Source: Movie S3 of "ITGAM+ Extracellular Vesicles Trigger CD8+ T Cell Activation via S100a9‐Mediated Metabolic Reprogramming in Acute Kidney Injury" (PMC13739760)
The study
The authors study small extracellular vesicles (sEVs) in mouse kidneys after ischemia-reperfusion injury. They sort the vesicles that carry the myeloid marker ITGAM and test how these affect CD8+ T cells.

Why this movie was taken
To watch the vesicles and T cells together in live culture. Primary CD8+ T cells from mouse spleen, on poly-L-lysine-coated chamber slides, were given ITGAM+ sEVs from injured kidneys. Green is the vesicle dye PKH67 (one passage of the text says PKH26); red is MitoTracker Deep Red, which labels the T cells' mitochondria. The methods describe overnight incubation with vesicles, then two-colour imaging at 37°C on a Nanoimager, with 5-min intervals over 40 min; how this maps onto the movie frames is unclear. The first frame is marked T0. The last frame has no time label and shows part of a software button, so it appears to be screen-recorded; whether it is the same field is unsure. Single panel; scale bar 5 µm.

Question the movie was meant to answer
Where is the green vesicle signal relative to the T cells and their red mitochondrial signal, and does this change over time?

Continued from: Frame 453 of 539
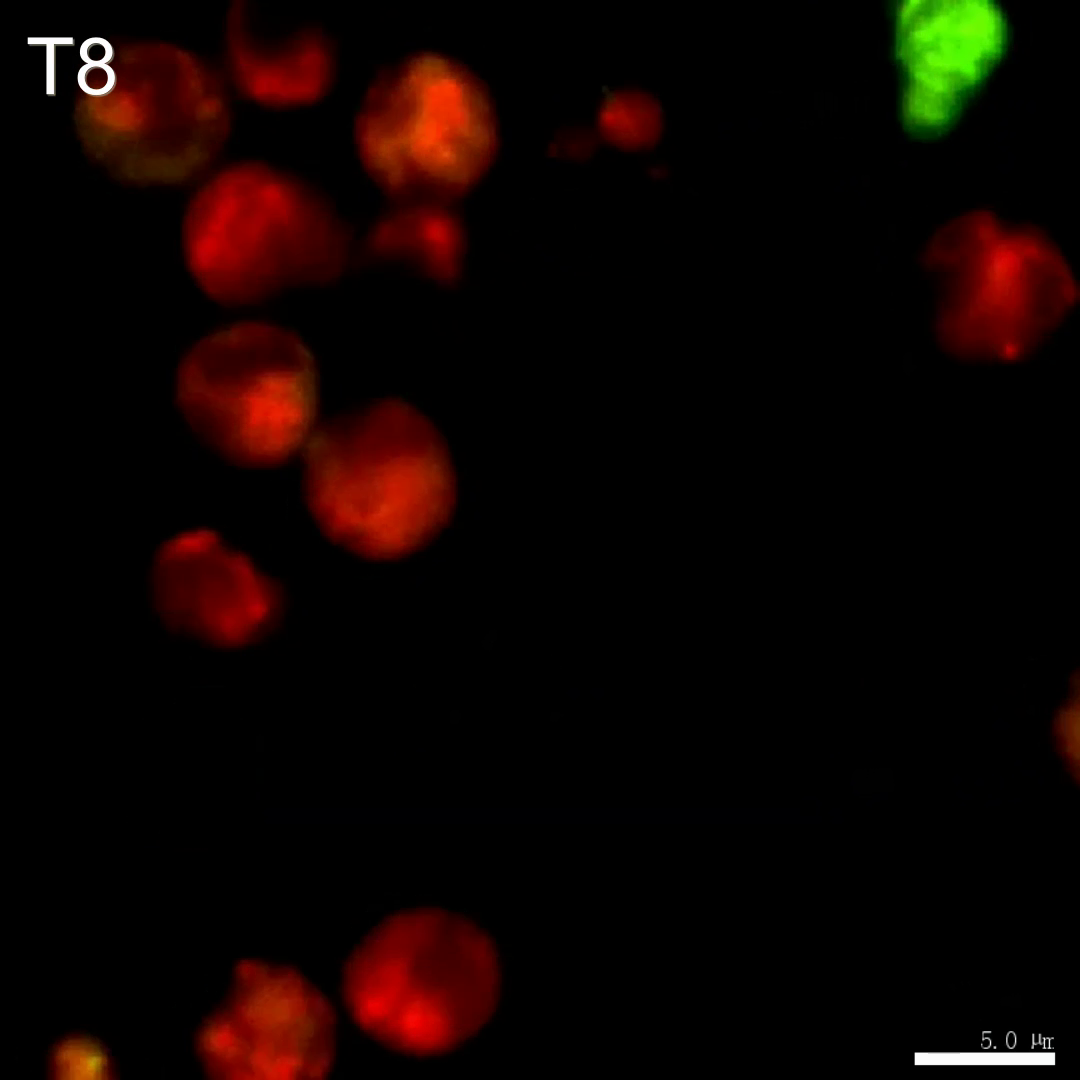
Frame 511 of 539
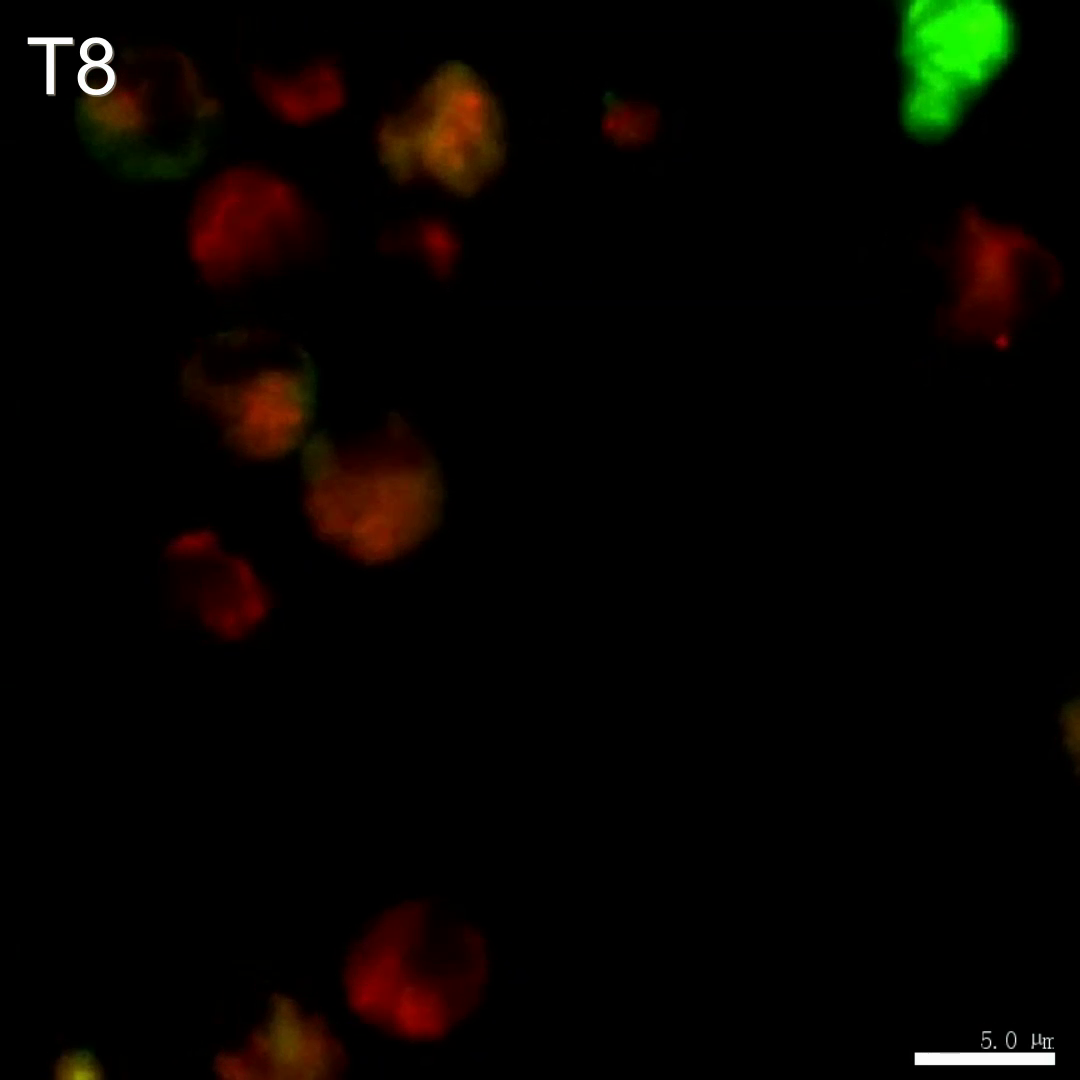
The T cells keep PKH67 mainly at their periphery while MitoTracker fades steadily, so overlap again falls without visible vesicle movement. In the cell beside the T8 label, a PKH67 crescent stands out on the side away from the mitochondria. The upper partner of the touching pair shows a thin PKH67 arc around its dark, probable nuclear space. Both fit dye in plasma membrane or outer cytoplasm.

The notched cell below the lobed body moves most: it travels about 1.4 µm away from that body and then returns past its starting point, briefly showing a small mixed-signal tip at its near margin. It looks loosely held and rocking rather than crawling.

The pair's contact now holds a distinct PKH67 patch roughly 1 µm wide. It stays there as the red around it dims, so it was probably unmasked rather than newly delivered; transfer is not shown. The mixed-signal cell near the top gains a lower indentation midway through and shifts about 0.5 µm, probably by turning or changing shape. Its central blend persists, which could be internalised dye or overlying membrane. A faint PKH67 tip on the small MitoTracker-positive body modestly supports its identity as the earlier roller. The cell below the pair still shows no obvious PKH67 despite fading, arguing against vesicle-driven depolarisation.

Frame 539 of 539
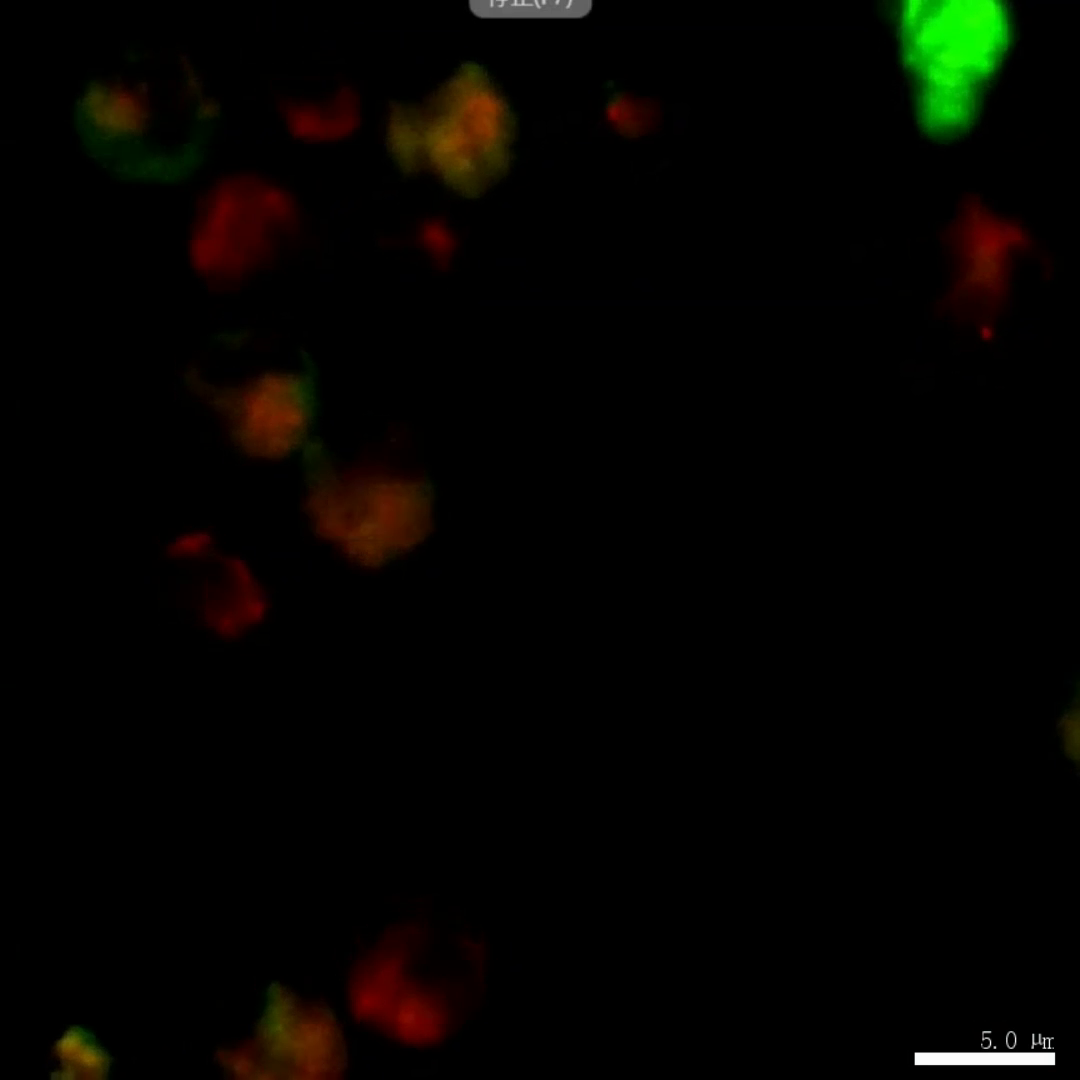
The T cells finish with PKH67 mostly at their periphery. The unlabelled final frame clearly continues the T8 field, and matched cells link that field back to T0: the small PKH67-poor cell, the upper partner of the touching pair and the lobed body keep their arrangement from clip to clip. The cell that was beside the T8 label keeps its PKH67 crescent opposite most of its mitochondria, as at T0, and the touching pair stays together with dim PKH67 at the contact. MitoTracker recedes to the densest regions, including in the PKH67-poor lower-edge cell, so this loss still need not involve vesicles.

The mixed-signal cell near the top gradually deepens the cleft beside its side lobe, turning about 10°, and its central blend persists. The knobbly lower-edge cell shifts slightly and shows clearer PKH67 on one projection, perhaps rotated into view or unmasked. The topmost crescent cell drifts about 1 µm.

Overall, the movie supports vesicles attached to T cells and probable dye in their membranes or outer cytoplasm. Internalisation remains possible in mixed-signal cells, but no vesicle is seen moving into mitochondria.

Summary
CD8+ T cells carry kidney-derived vesicles, or their PKH67 dye, at the plasma membrane and probably in outer cytoplasm. The movie joins five acquisitions, cut at frames 112, 219, 323 and 427. Labels run T0–T8, possibly 5-min steps. The fields overlap: several cells and the lobed body keep their arrangement from T0, displaced about 8 µm at the first cut. Each later clip opens on a held still (to frames 124, 245, 339 and 451) and then jumps, so the motion and fading in those steps have no known speed.

At T0, PKH67 is punctate at cell rims, with fainter diffuse dye in several cells. Puncta move and turn with individual cells (frames 23–217), indicating tethering or uptake just beneath the membrane. Around T4 (frames 247–321), a MitoTracker-rich body rolls with two attached clusters. At T6, diffuse PKH67 looks broad and surrounds probable nuclei. The last clip, through frame 539, keeps peripheral crescents and some mixed cells. MitoTracker fades within each clip and returns at each cut, so mixing of the two signals largely follows red visibility.

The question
Partly answered. PKH67 lies mainly at T-cell edges (frames 1, 111, 125) and as diffuse signal around nuclei and overlapping mitochondria in some cells (frames 1, 113, 409, 539). A change in location over time is not shown. One matched cell has a PKH67 crescent opposite its mitochondria at T0 and still at T8. Diffuse signal looks strongest at T6, but matched cells rise together (about 2.6- to 2.9-fold between the openings of T4 and T6) and fall together to about a quarter after frame 426, as a clip-wide display or illumination change would produce. The cell with its dark space above its mitochondria brightens about fivefold from T0 to T2, more than some neighbours, so some dye gain there remains possible. No vesicle is seen entering a cell or its mitochondria; without depth information, overlap cannot establish either. Lipophilic dyes such as PKH67 can also reach cells without vesicles [PMC5699187], and this movie has no dye-only control.

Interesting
1. T cells differ persistently in vesicle signal. One small cell matched from T0 to the end stays almost PKH67-free near PKH67-rich neighbours, even in the brightest clip. This could reflect activation state or receptor levels. Confidence in the difference is fairly high, in its cause low. Test by sorting cells by PKH67 and comparing CD44, CD62L and adhesion molecules, with a dye-only control.

2. The lobed body changes on its own. During T0 its main part gains PKH67 about threefold while its lobe and the T cells do not, and from T4 it also opens each clip with red signal it lacked at T0, nearly matching bright T cells by T8. A dying cell may admit vesicles or free dye and bind MitoTracker non-specifically. Confidence is moderate for the changes and low for the cause, because focus may contribute and it may not be a T cell. Test with annexin V, a viability dye, CD8 staining and dye-only controls.

3. MitoTracker loss is largely reversible in the same cells, PKH67-poor ones included. MitoTracker Deep Red is a carbocyanine [PMC8361836], and the cyanine Cy5 can enter long-lived off states [PMC13197066], so recovery from such states is a guess; display changes or dye reloading would also fit. Confidence in reversibility is fairly high, in its cause low. Test with raw intensities, varied laser power, vesicle-free cells and TMRM with FCCP.

